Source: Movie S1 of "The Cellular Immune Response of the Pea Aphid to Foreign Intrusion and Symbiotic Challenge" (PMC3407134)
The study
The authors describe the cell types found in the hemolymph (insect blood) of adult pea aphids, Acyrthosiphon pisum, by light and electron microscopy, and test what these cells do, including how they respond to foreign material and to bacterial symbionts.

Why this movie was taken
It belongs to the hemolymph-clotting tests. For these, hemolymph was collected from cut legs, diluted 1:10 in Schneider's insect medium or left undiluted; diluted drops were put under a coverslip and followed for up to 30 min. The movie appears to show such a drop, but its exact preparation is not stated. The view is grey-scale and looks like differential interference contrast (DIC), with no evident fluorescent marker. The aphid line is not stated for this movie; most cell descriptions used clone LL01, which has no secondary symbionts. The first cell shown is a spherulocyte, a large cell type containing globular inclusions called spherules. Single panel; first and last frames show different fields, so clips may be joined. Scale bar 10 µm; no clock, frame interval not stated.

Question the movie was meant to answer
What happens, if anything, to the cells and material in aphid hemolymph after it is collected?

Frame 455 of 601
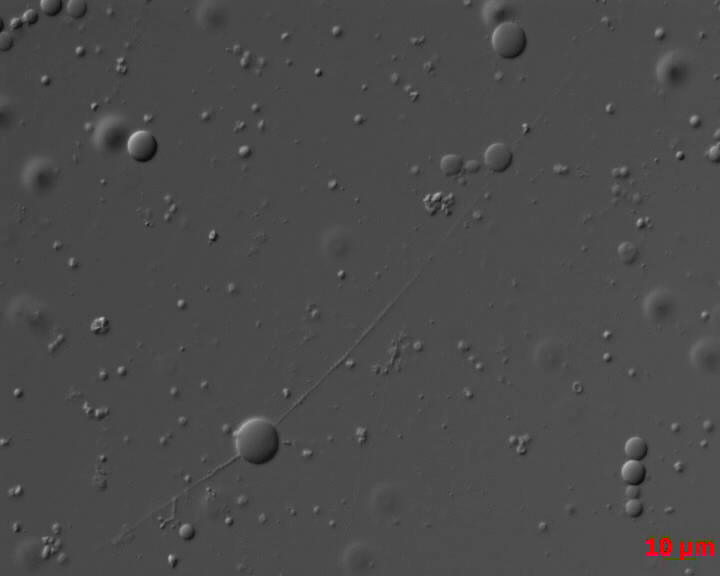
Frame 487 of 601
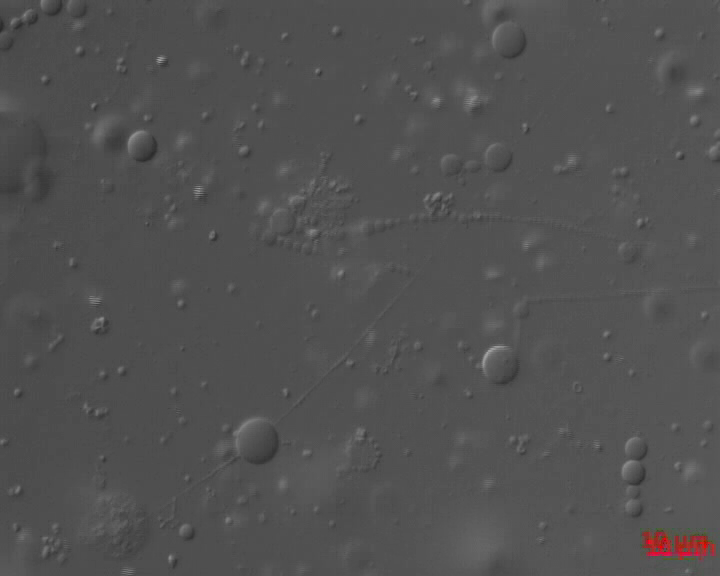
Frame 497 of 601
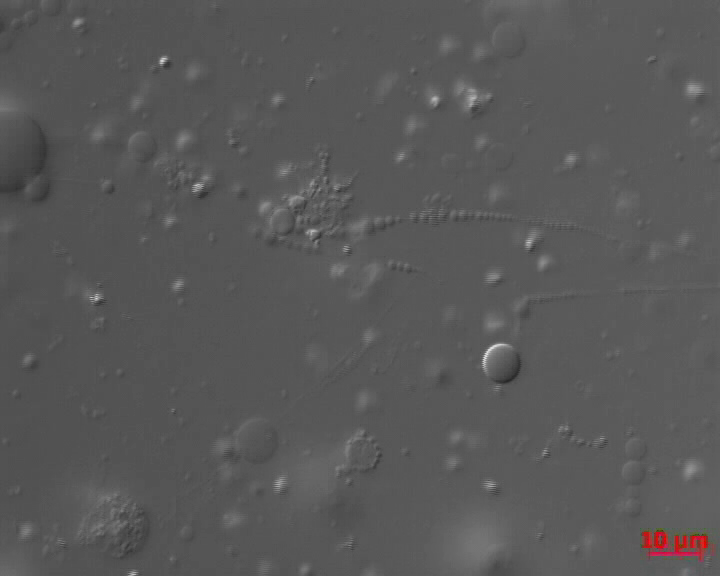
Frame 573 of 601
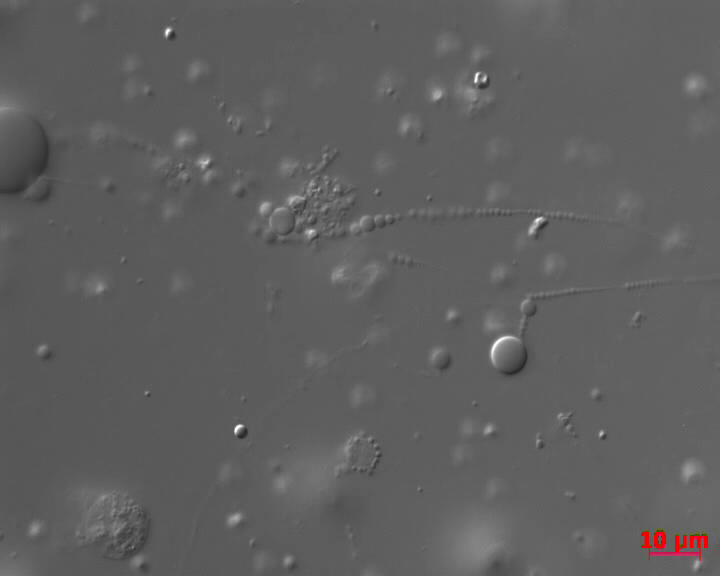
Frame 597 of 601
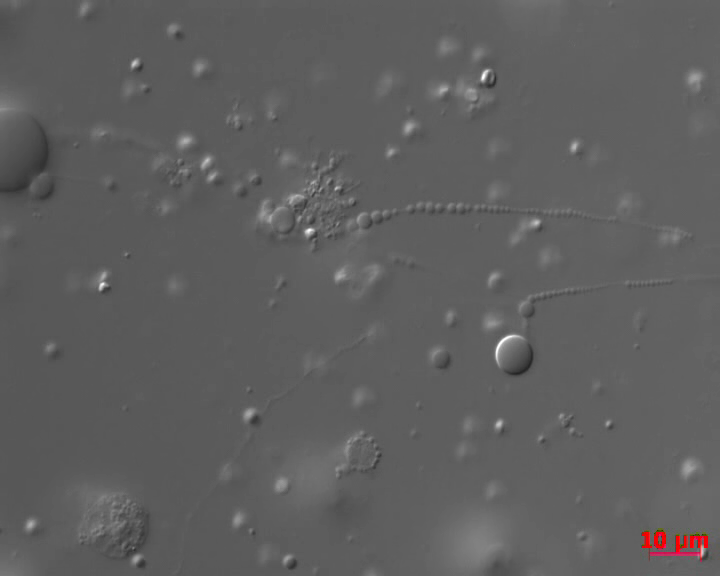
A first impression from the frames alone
Graded, segmented bead chain that looks like a pearled thread. Seen: beads shrink over the first few, enlarge again past a narrow neck, then taper to a faint tail ending at a granule. The neighbouring thread shows beads, a bare stretch, then beads again. Bead order does not change and no bead forms or merges. Established: membrane tubes and viscous threads can pearl under surface tension, whereas randomly trapped granules need not be ordered by size. Inference: material was drawn out of a broken or degranulating hemocyte and beaded before filming. The background does not describe this structure.

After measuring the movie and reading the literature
Aphid blood cell threads beaded by size
Threads in drops of pea-aphid blood look like strings of pearls, as the authors already reported; in all three threads we measured the pearls grow smaller along the thread, but only one of the three shows finer size ordering, and how the pearls form was not filmed.

When a pea aphid bleeds, its large spherulocytes fall apart and the drop fills with granules, blebs and threads. The first reader asked whether a beaded strand in the last field is a pearled thread rather than granules caught on a fibre. The deciding tests, filming the beads as they form and staining for membrane, cannot be run on this movie. What follows is therefore about shape.

The strand is real. Its field holds 20 distinct pictures. The detector finds about 26 peaks per picture along it and 2-4 on parallel lines beside it. Spacing runs from about 2.8 to 1 µm. Beads shrink, pass a neck, enlarge, shrink, and enlarge once more.

My first width measurement ignored small sideways shifts between pictures, so I repeated it with registration. An overall size trend is present in 3 of 3 measured threads: the chain (p=0.0006), its neighbour (p=0.047) and a thread in an earlier field (p=0.03, beads picked by hand). Finer order, where adjacent beads match beyond the trend, is firm only in the chain, where it appears in 17 of 20 pictures. The neighbouring thread does not show it (p=0.17), and the field-4 thread shows it only under some treatments. The chain's spacing trend alone is borderline (p=0.058). So size ordering in runs describes one strand, not the class.

The neighbouring thread's bare stretches hold a faint continuing thread. The 'faint tail' of the chain is partly focus. Other fields show smooth cords and spindle swellings, which may or may not be earlier stages, because the clips have no clock.

I favour a continuous thread of cytoplasm or membrane that rounded up into beads, at about 55%. Granules on an unseen fibril remain a serious rival: small spherules are 1-2 µm, and two of three threads lack firm local order. Beads that look in contact also rule out the simplest surface-tension beading of a fixed-length cylinder. Shortening or water loss would be needed and was not seen.

The source paper already reports the structure. Blebs from spherulocytes 'rapidly changed into long strings of pearls', pictured in Fig. 4C, with this movie cited. Figs 1, 2 and S1 show spherulocytes and their remains, no strands. Beaded membrane protrusions are also known in apoptotic monocytes, without size order, and beading of membrane tubes is established. What remains new is modest: measured trends in three threads, local order in one, and a geometric limit on mechanism.

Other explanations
1. Separate granules or small spherules on an unstained fibril (about 33%). For: yellow spherules are 1-2 µm, like many beads; beads touch; free granules abound; the faint thread in bare stretches could itself be the fibril; 2 of 3 threads lack firm neighbour order beyond a trend. Against: size trend in 3 of 3, and strong local order in the chain (17 of 20 pictures). A size-sorting route, such as granules leaving in file through a tube, would remove these objections.

2. Active beaded protrusion like apoptotic beaded apoptopodia (about 8%). For: same look, beads 1-4 µm. Against: described in apoptotic monocytes, whereas this is cell breakage soon after bleeding; no marker here.

3. Focus, compression or cross-fade artefact (under 2%): beads recur in 20 pictures, far above off-line controls. Focus does alter the far tail.

4. Bacterial chain (under 2%): beads run from about 1 to nearly 3 µm on one chain and fade into thin thread.

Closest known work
Nearest, opened: PMC3407134 (the source), same movie, same strands, called strings of pearls from spherulocyte blebs. Left as new: measured size trend in 3 threads, local order in 1, bare stretches, and a geometric limit on mechanism.

PMC4490561 (opened): apoptotic monocytes with beads-on-a-string protrusions, uniform (about 1 µm) or non-uniform (1-4 µm, no obvious pattern in size). Same look; different cell and cause, no size order.

PMC7018976 (opened): theory of beads on membrane nanotubes; no clotting.

PMC11900186 (opened): hypotonic swelling bulges retraction fibres, mostly at junctions; no graded chains in the passages read.

PMC7023112 (opened): Drosophila clot review; passages read describe cross-linked fibres, no pearled strands.

PMC11706780 (abstract only): pearls-on-a-string axons.

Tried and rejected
Neighbour order as a general property: rejected after registration; only 1 of 3 threads holds. Steady taper: rejected; the chain re-enlarges twice. Truly bare tail: rejected for much of its length. Fixed-length, constant-volume Rayleigh-Plateau beading: rejected on geometry. Per-picture peak lists missed small beads, so registered averages were used. A check widths were superseded by a check. A search for platelet 'string of pearls' strands found only loosely related papers.

